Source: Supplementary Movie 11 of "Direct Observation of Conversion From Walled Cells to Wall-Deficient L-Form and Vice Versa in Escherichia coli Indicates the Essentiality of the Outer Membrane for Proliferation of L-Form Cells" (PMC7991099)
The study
The authors trap E. coli in a microfluidic device under a ceiling of set height, in high-sugar (hypertonic), Mg2+-containing medium under N2 (anaerobic). They add and remove drugs that block cell wall synthesis and ask what the outer membrane and its proteins do in wall-deficient cells.

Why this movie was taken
It tests Lpp, an outer membrane lipoprotein that binds the peptidoglycan wall. Four panels: top, Δlpp (no Lpp); bottom, lppΔK58 (Lpp lacking the lysine that bonds covalently to peptidoglycan). Left, 0.7 µm ceiling; right, 1.1 µm ceiling. Penicillin G is added at time 0 and removed after 12 h; labels show +PenG or −PenG. Phase contrast, no fluorescent marker. The regularly spaced dark square-like structures are braces of the plate, not cells. Images every 10 min, clock in h:min, 00:00 to 24:00. Scale bar 5 µm in the matching figure.

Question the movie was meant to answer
How do cell shape, survival and division change during penicillin G and after its removal, and do they differ between the two lpp mutants and the two ceiling heights?

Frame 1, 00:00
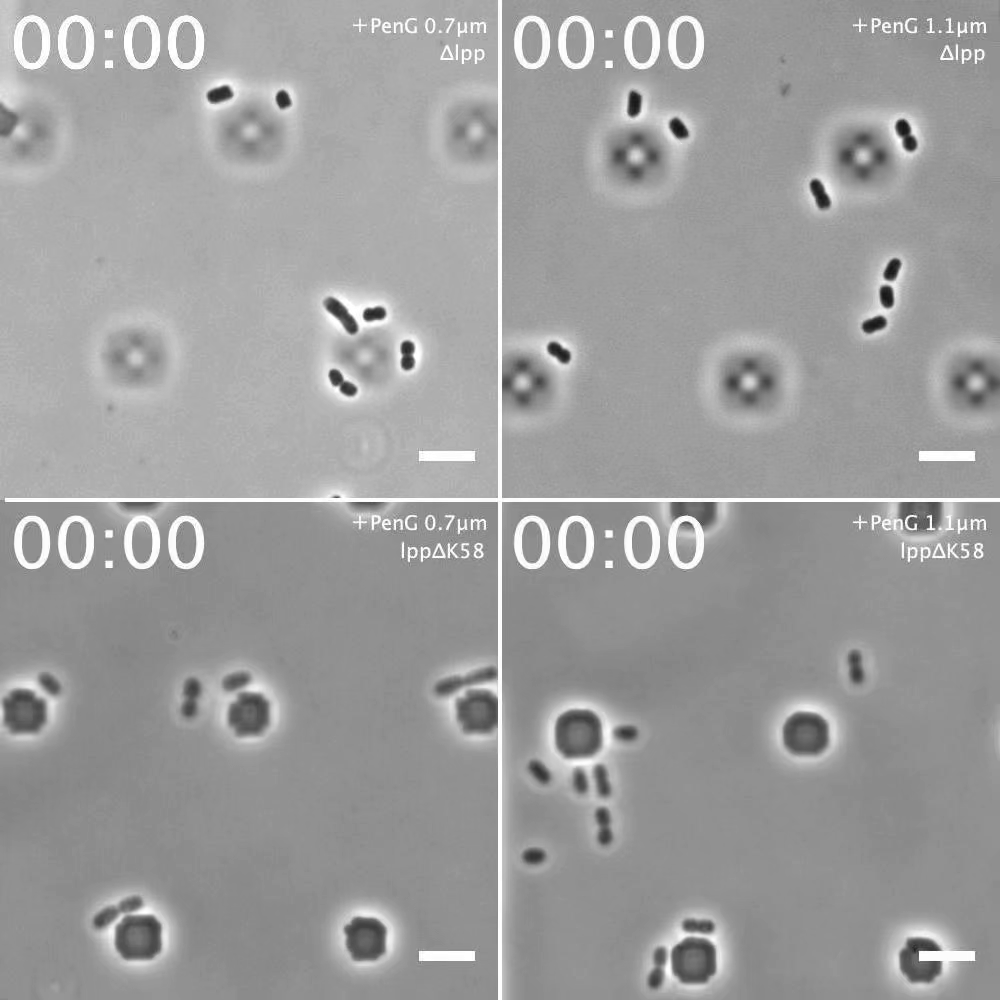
These E. coli cells are still walled and growing, because penicillin G has only just been added and has not yet changed their shape. In all four conditions they are short rods of about 2 µm, many pinched at midcell or lying in end-to-end pairs. Septal wall synthesis was therefore active up to now. One longer Δlpp rod under the low ceiling is probably late in its cycle or delayed in division.

The envelope has an inner membrane, a thin peptidoglycan mesh that sets rod shape and resists turgor, and an outer membrane stiffened by Mg2+-bridged lipopolysaccharide. Lpp normally staples the outer membrane to the mesh through its terminal lysine. Δlpp removes the protein, while lppΔK58 keeps it but loses the covalent bond. Both mutants still make rods, so that link is not needed for rod shape; other proteins, such as OmpA and Pal, bind the wall noncovalently.

Penicillin acylates the transpeptidases that crosslink new peptidoglycan, while hydrolases keep cutting, so the wall should fail. Hypertonic medium lowers the osmotic drive to burst. The experiment asks whether untethered outer membranes can contain a wall-less cell, whether a 0.7 or 1.1 µm space matters, and whether survivors resume division after the drug is removed. The darker Δlpp cells may reflect focus, since the braces differ too.

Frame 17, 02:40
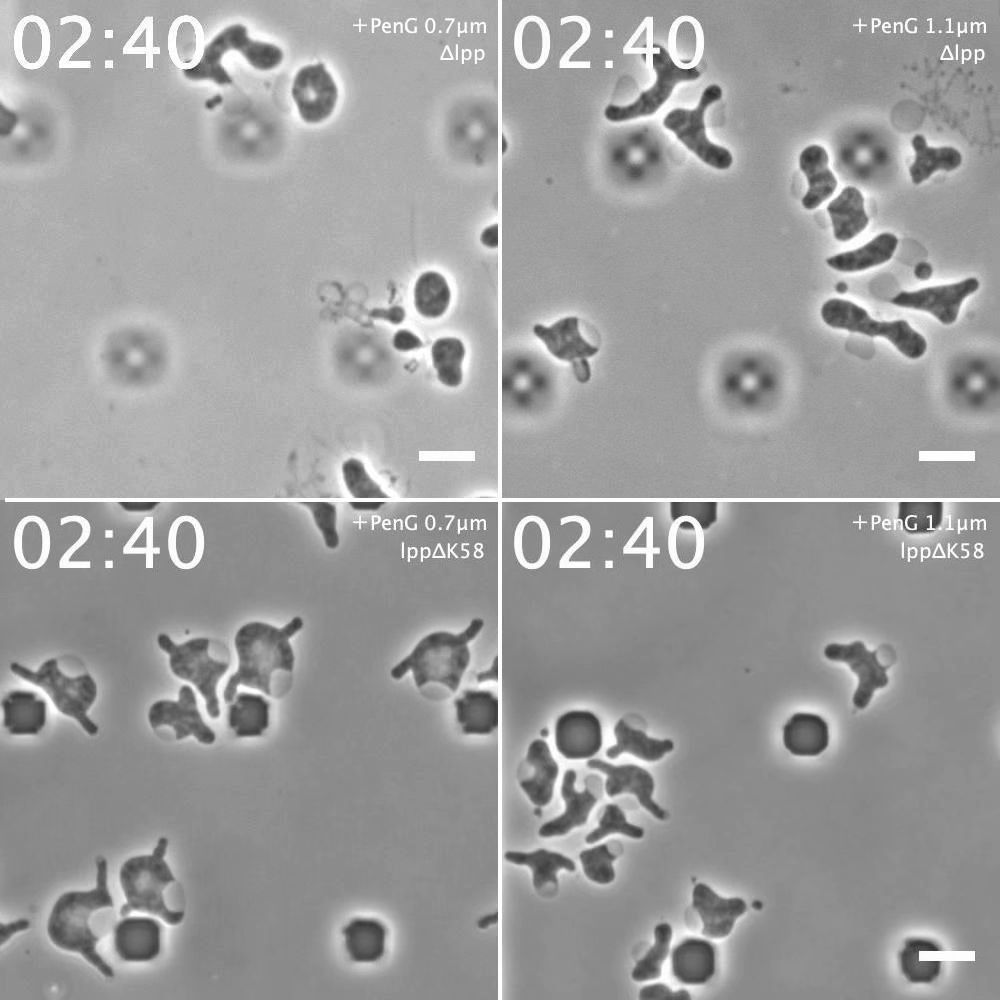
Penicillin G has broken the rods' shape control without stopping growth. All four populations first elongate; from about 00:50 in Δlpp and 01:10 in lppΔK58, cells bulge, often near midcell, and become large irregular bodies. Wall cutting probably outpaces crosslinking where synthesis was busiest. Rod-width arms on many bodies are probably older polar wall that still holds its shape: under 0.7 µm, one Δlpp body swells out of its rod and leaves arm pieces behind by 02:30. Mass increases without normal division, so biosynthesis continues although septation fails.

Phase-pale pockets now flank dark cytoplasm in both mutants. They are probably swollen periplasm, where the outer membrane has separated from the inner membrane, plausibly eased by the missing covalent tether, though without a membrane marker this is inference.

Under the low ceiling, the long Δlpp rod lyses between 01:20 and 01:50, leaving pale ghosts, while lppΔK58 bodies spread broad and thin. Δlpp at 1.1 µm mostly survives, with some debris suggesting lysis, and by 02:40 several of its bodies are already narrowing into long or branched shapes.

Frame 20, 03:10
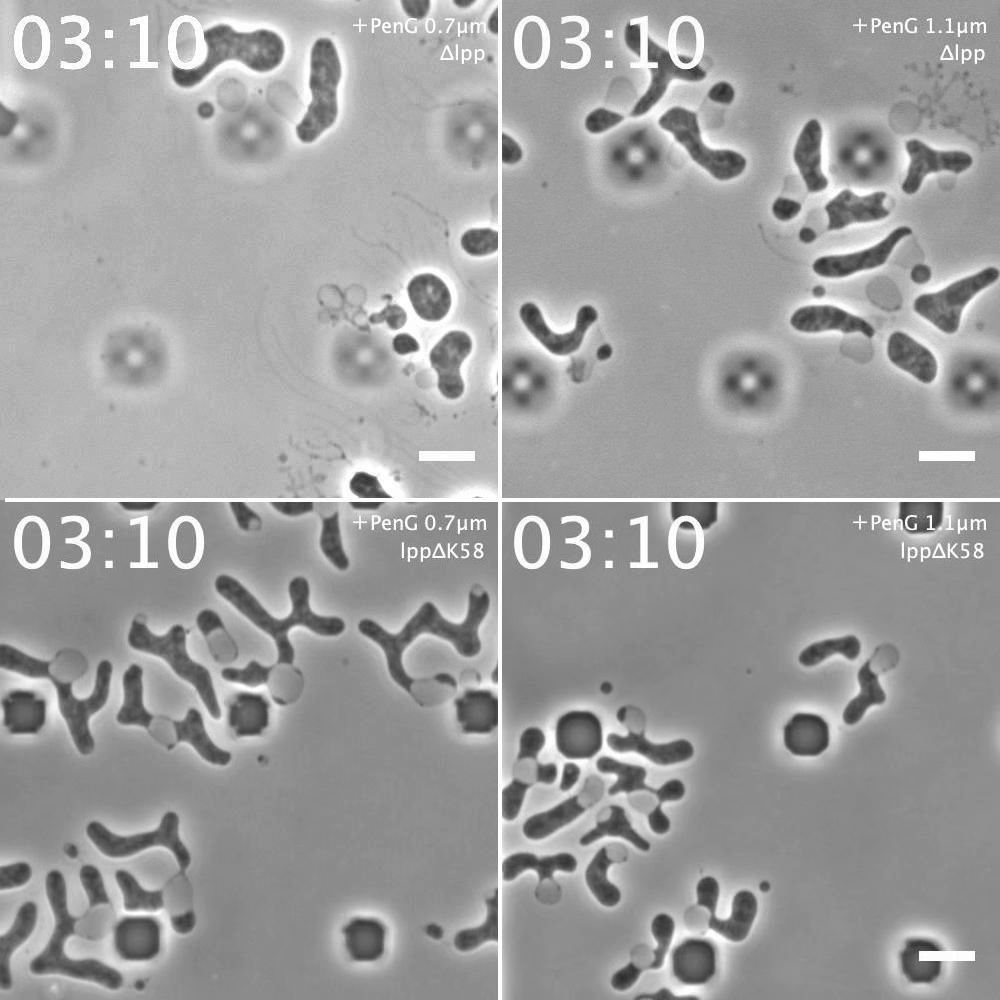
Narrowing and branching, already under way in Δlpp at 1.1 µm, now sweep through lppΔK58, and some cells are dividing despite penicillin. In lppΔK58 under 0.7 µm, the two broad bodies by one brace become several dark, multi-armed pieces by 02:50, and most others follow by 03:00. This is too fast for growth alone, so the cytoplasm probably redistributes, perhaps as the last restraining wall gives way. Arms now arise from the bulged bodies themselves, so not every rod-width arm need be old polar wall.

Cytoplasm separates into pieces: the isolated lppΔK58 cell at 1.1 µm splits into two by 03:10, as does a long Δlpp body there. Other pieces stay bridged by pale pockets, which look like shared outer-membrane compartments, so cytoplasmic separation probably can precede outer-membrane separation. In other work, E. coli L-forms divide even when FtsZ is depleted, including under penicillin G (PMC11589767), so membrane forces could suffice, although residual wall synthesis or FtsZ could contribute here.

Δlpp under 0.7 µm changes less, although one pale-centred body opens and elongates.

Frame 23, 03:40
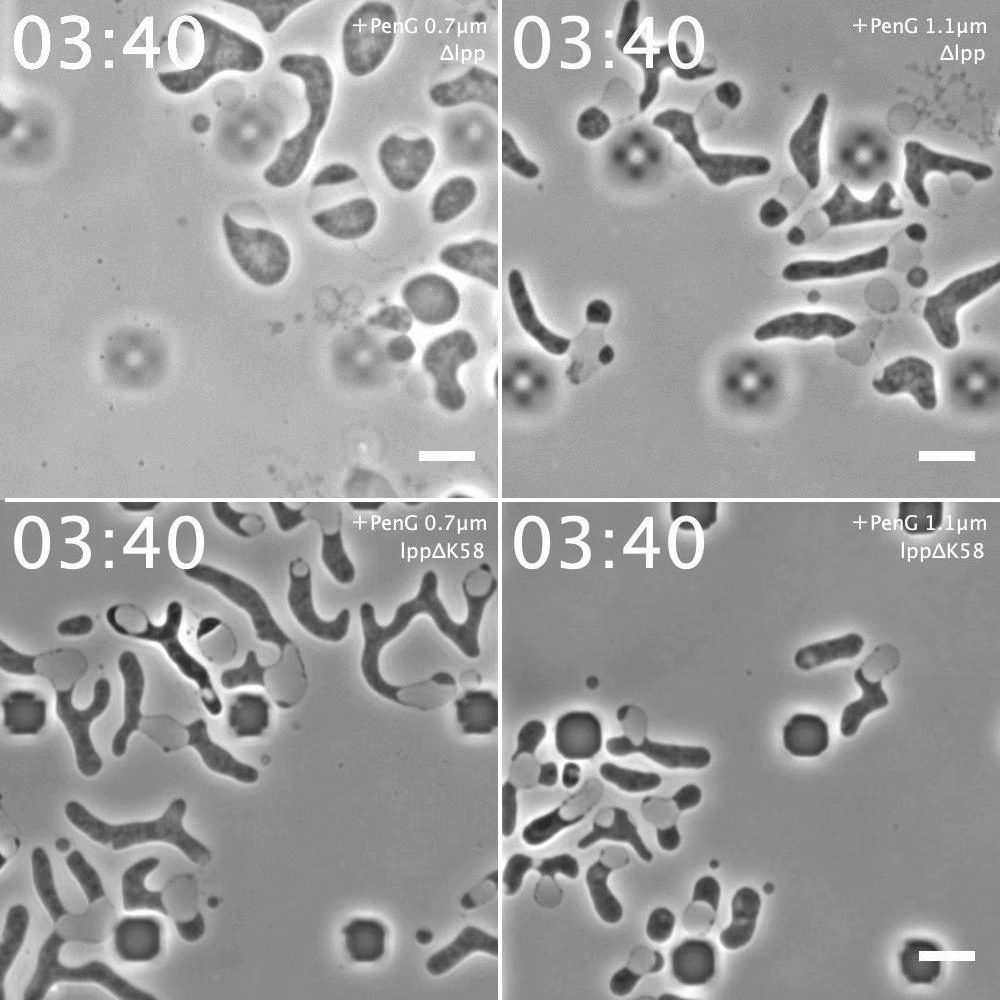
Division without a working wall continues, and the cytoplasm again separates before the outer membrane does. In Δlpp at 1.1 µm, a V-shaped cell breaks by 03:20 into a long arm and a rounded piece, yet a pale pocket still joins them at 03:40. In lppΔK58, a branched cell under 0.7 µm sheds an arm by 03:20 and a U-shaped cell at 1.1 µm comes apart, so both strains can divide irregularly.

Large Δlpp bodies drift into view under 0.7 µm. One holds two cytoplasmic masses within a single smooth outline, supporting the idea of an outer membrane enclosing swollen periplasm. These bodies are still mostly broad while Δlpp at 1.1 µm forms narrow, tapering arms. A low ceiling alone does not prevent narrowing, because lppΔK58 became narrow under the same 0.7 µm by 03:00; these Δlpp bodies may simply be at an earlier stage.

Some cells are failing: two lppΔK58 cells under 0.7 µm abruptly darken and shrink around pale compartments by 03:30–03:40, probably cytoplasmic water loss or collapse. A round Δlpp body loses its internal texture, perhaps early death, and another abruptly pales, consistent with lysis.

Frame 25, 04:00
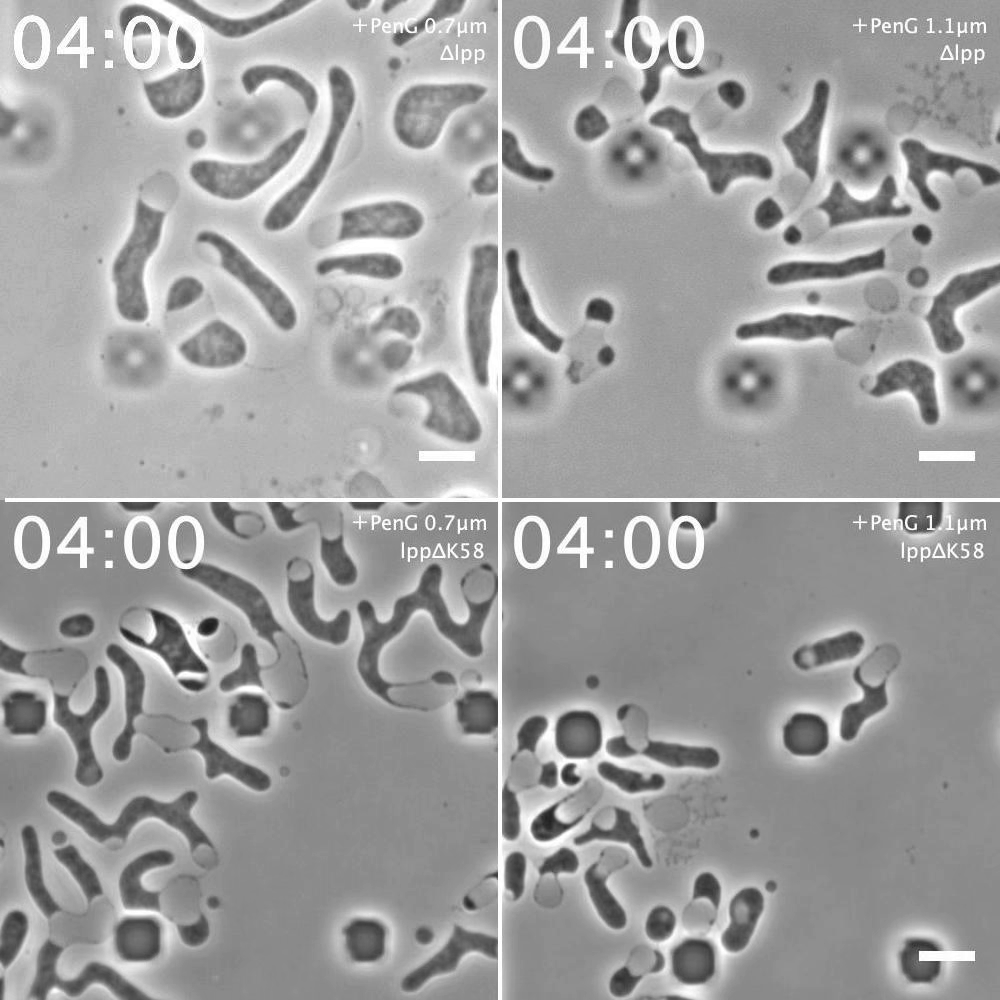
Δlpp cells under the 0.7 µm ceiling now change shape the way the other populations did earlier. Between 03:40 and 04:00 several broad bodies become narrower and elongated, some with a pale pocket left at one end. That is too fast for growth alone, so cytoplasm is probably redistributing within a soft envelope. Tight confinement therefore delays narrowing at most; it does not block it in cells without Lpp.

Cytoplasmic separation continues there too: a long curved cell appears to split by 04:00, while the two masses in the shared body move apart but remain joined by their pale compartment.

Lysis also continues. The round, textureless Δlpp body is replaced by debris, supporting early death. In lppΔK58 at 1.1 µm, two dark masses sharing one pocket both burst between 03:50 and 04:00, yet the pocket persists, so its membrane may outlast the cytoplasm. The darkened lppΔK58 cell at 0.7 µm retracts its arms rather than growing. Δlpp at 1.1 µm changes modestly.

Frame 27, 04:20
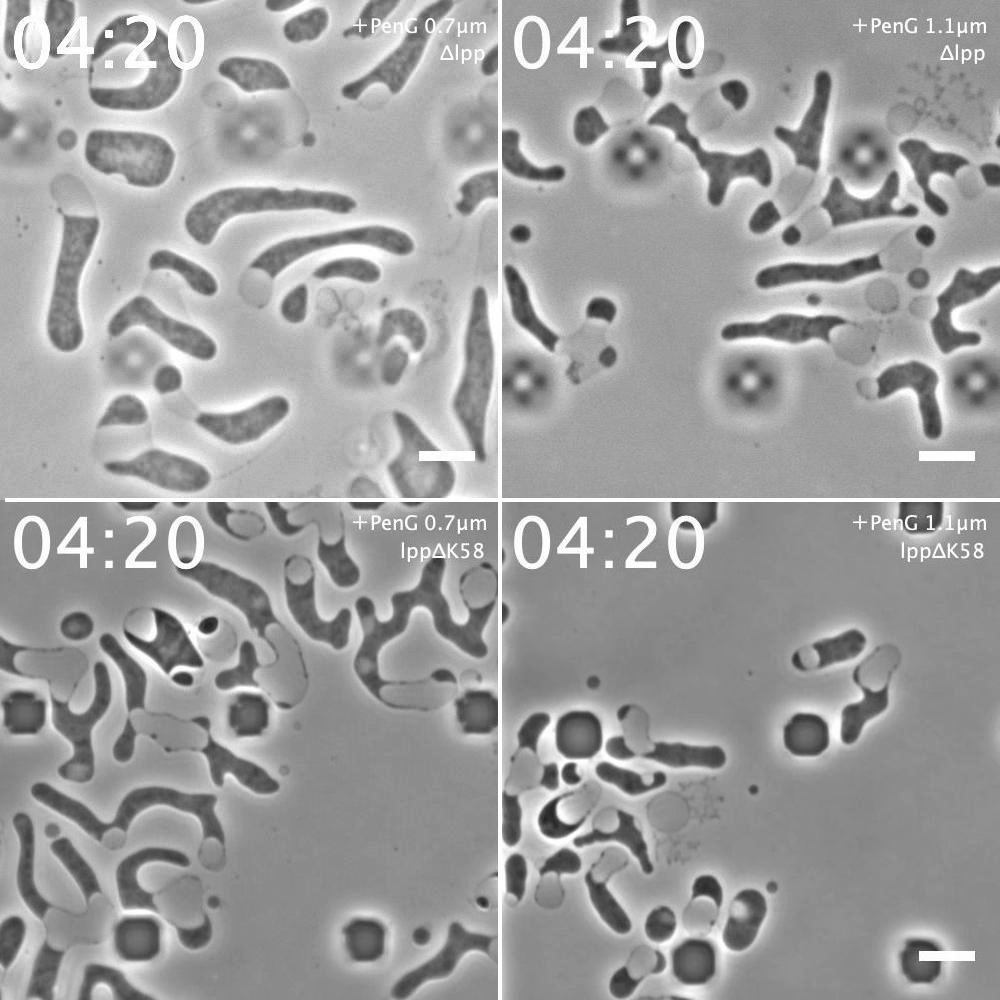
Δlpp cells under the 0.7 µm ceiling are now dividing their cytoplasm, in the same irregular way as the other populations. A cell with a small pocket near one end splits by 04:10 into a small rounded piece and a long one, and a long curved cell separates into two masses; both pairs stay joined by pale compartments at 04:20. A hooked cell sheds its tip by 04:20 with no visible bridge. Inner-membrane separation thus again seems to precede outer-membrane separation, and tight confinement without Lpp does not prevent it.

Their shape is still fluid: one broad body stretches into a long, tapering cell within 20 min, while a neighbour apparently shortens and broadens. Narrowing is therefore probably reversible, as expected of a cytoplasm moving within a soft envelope.

The other populations change less. The pocket left by the lysed lppΔK58 cells at 1.1 µm persists, supporting a sealed, durable membrane. Nearby, another cell's cytoplasm, darkening since about 03:40, condenses into a dark crescent around its pocket. It probably loses water to the swelling periplasm; whether it can recover is not yet clear.

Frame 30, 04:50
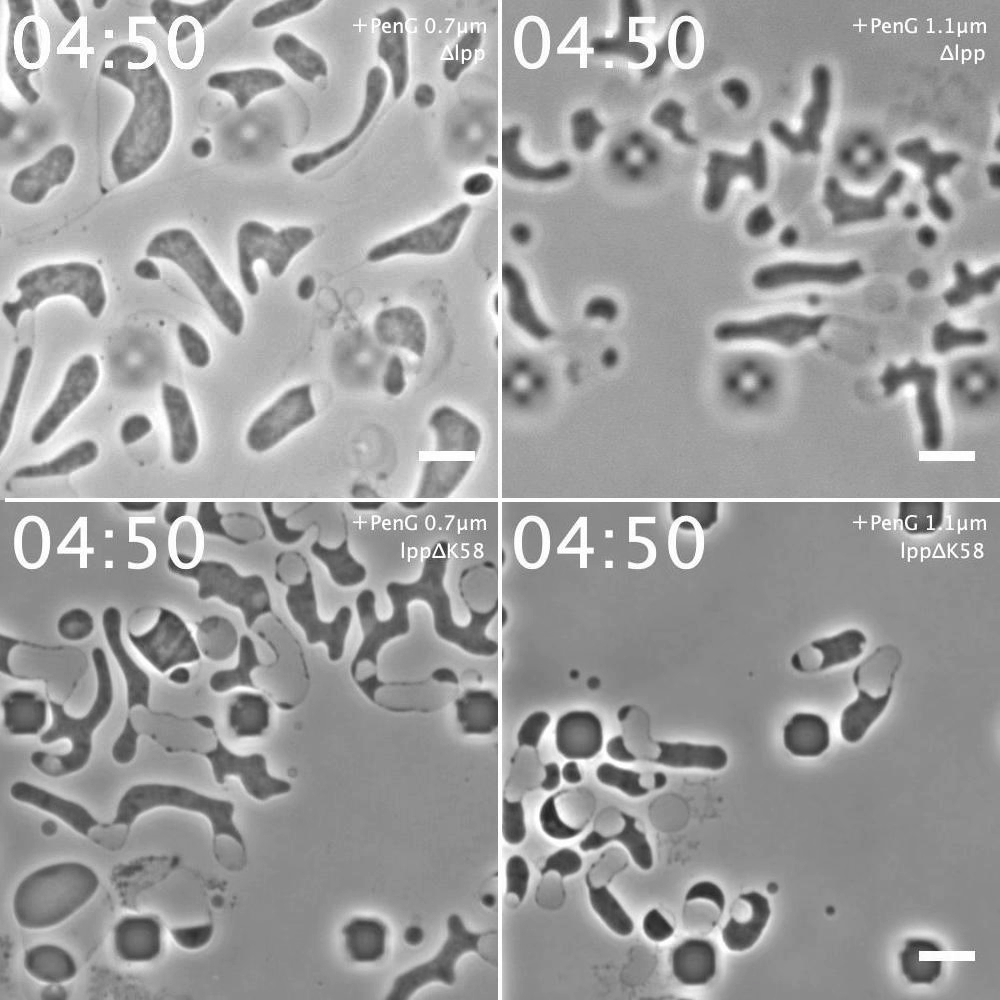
Δlpp cells keep dividing and reshaping, while more lppΔK58 cells fail. Under 0.7 µm, a V-shaped Δlpp cell splits by 04:40 into a narrow rod and an arched body still joined by a pale pocket. Fine threads trail from several cells, probably outer membrane drawn out as pieces move apart. At 1.1 µm, a branched Δlpp cell and a C-shaped one each separate into two cytoplasmic masses; softer focus hides any remaining bridges.

In lppΔK58 under 0.7 µm, a group of long cells becomes broad and grey by 04:40, then pale, smooth ovals and debris, consistent with lost cytoplasm. Their C-shaped neighbour darkens first, then bursts, supporting condensation as a sign of failure. However, an earlier darkened cell broadens and pales without bursting, so condensation may be partly reversible. Beside it, a small dense mass disappears as its pocket turns grey, as if cytoplasm spilled into a compartment still sealed by outer membrane. At 1.1 µm, another lppΔK58 cell lyses by 04:50.

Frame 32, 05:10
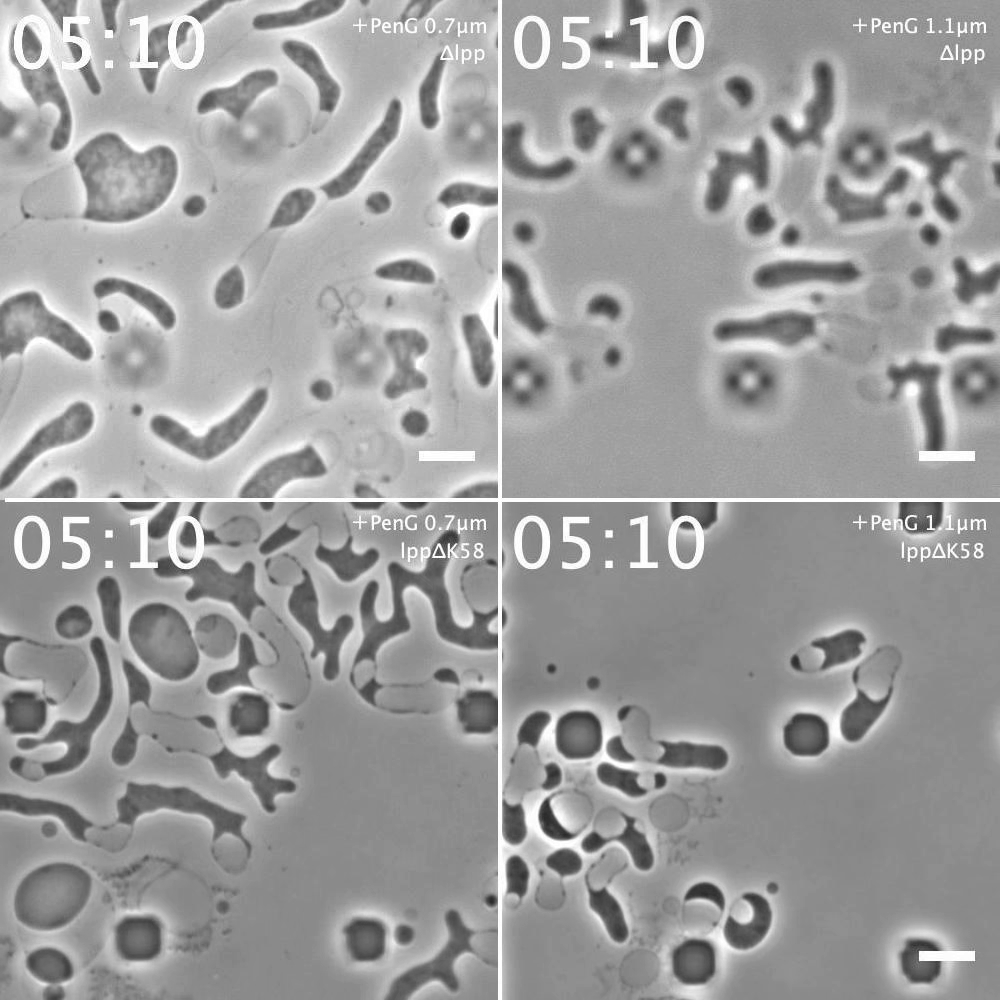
Penicillin-treated Δlpp cells keep partitioning their cytoplasm under the 0.7 µm ceiling. One long, narrow cell becomes a chain of three masses by 05:00; as the end pieces move apart, a tapering pale bridge still joins two of them at 05:10, probably shared outer membrane being drawn out. Another cell thins at its middle into a dumbbell, then apparently splits. Such necking could reflect membrane tension, movement or residual division machinery; the frames cannot separate these. Δlpp at 1.1 µm changes little.

In lppΔK58 under 0.7 µm, the darkened, streaked cell abruptly becomes a smooth grey oval by 05:10, losing its pocket and the small mass beside it. Its inner membrane probably ruptured, letting cytoplasm fill a still-sealed outer membrane, so the partial recovery I suggested earlier was more likely a step toward death. A dark cap on another pocket vanishes by 05:00, leaving a pale shell.

At 1.1 µm, one small lppΔK58 cell darkens and then lyses by 05:00, while another condenses into a crescent around its pocket but stays intact. Condensation is therefore followed by rupture in some cells but not, so far, in others.

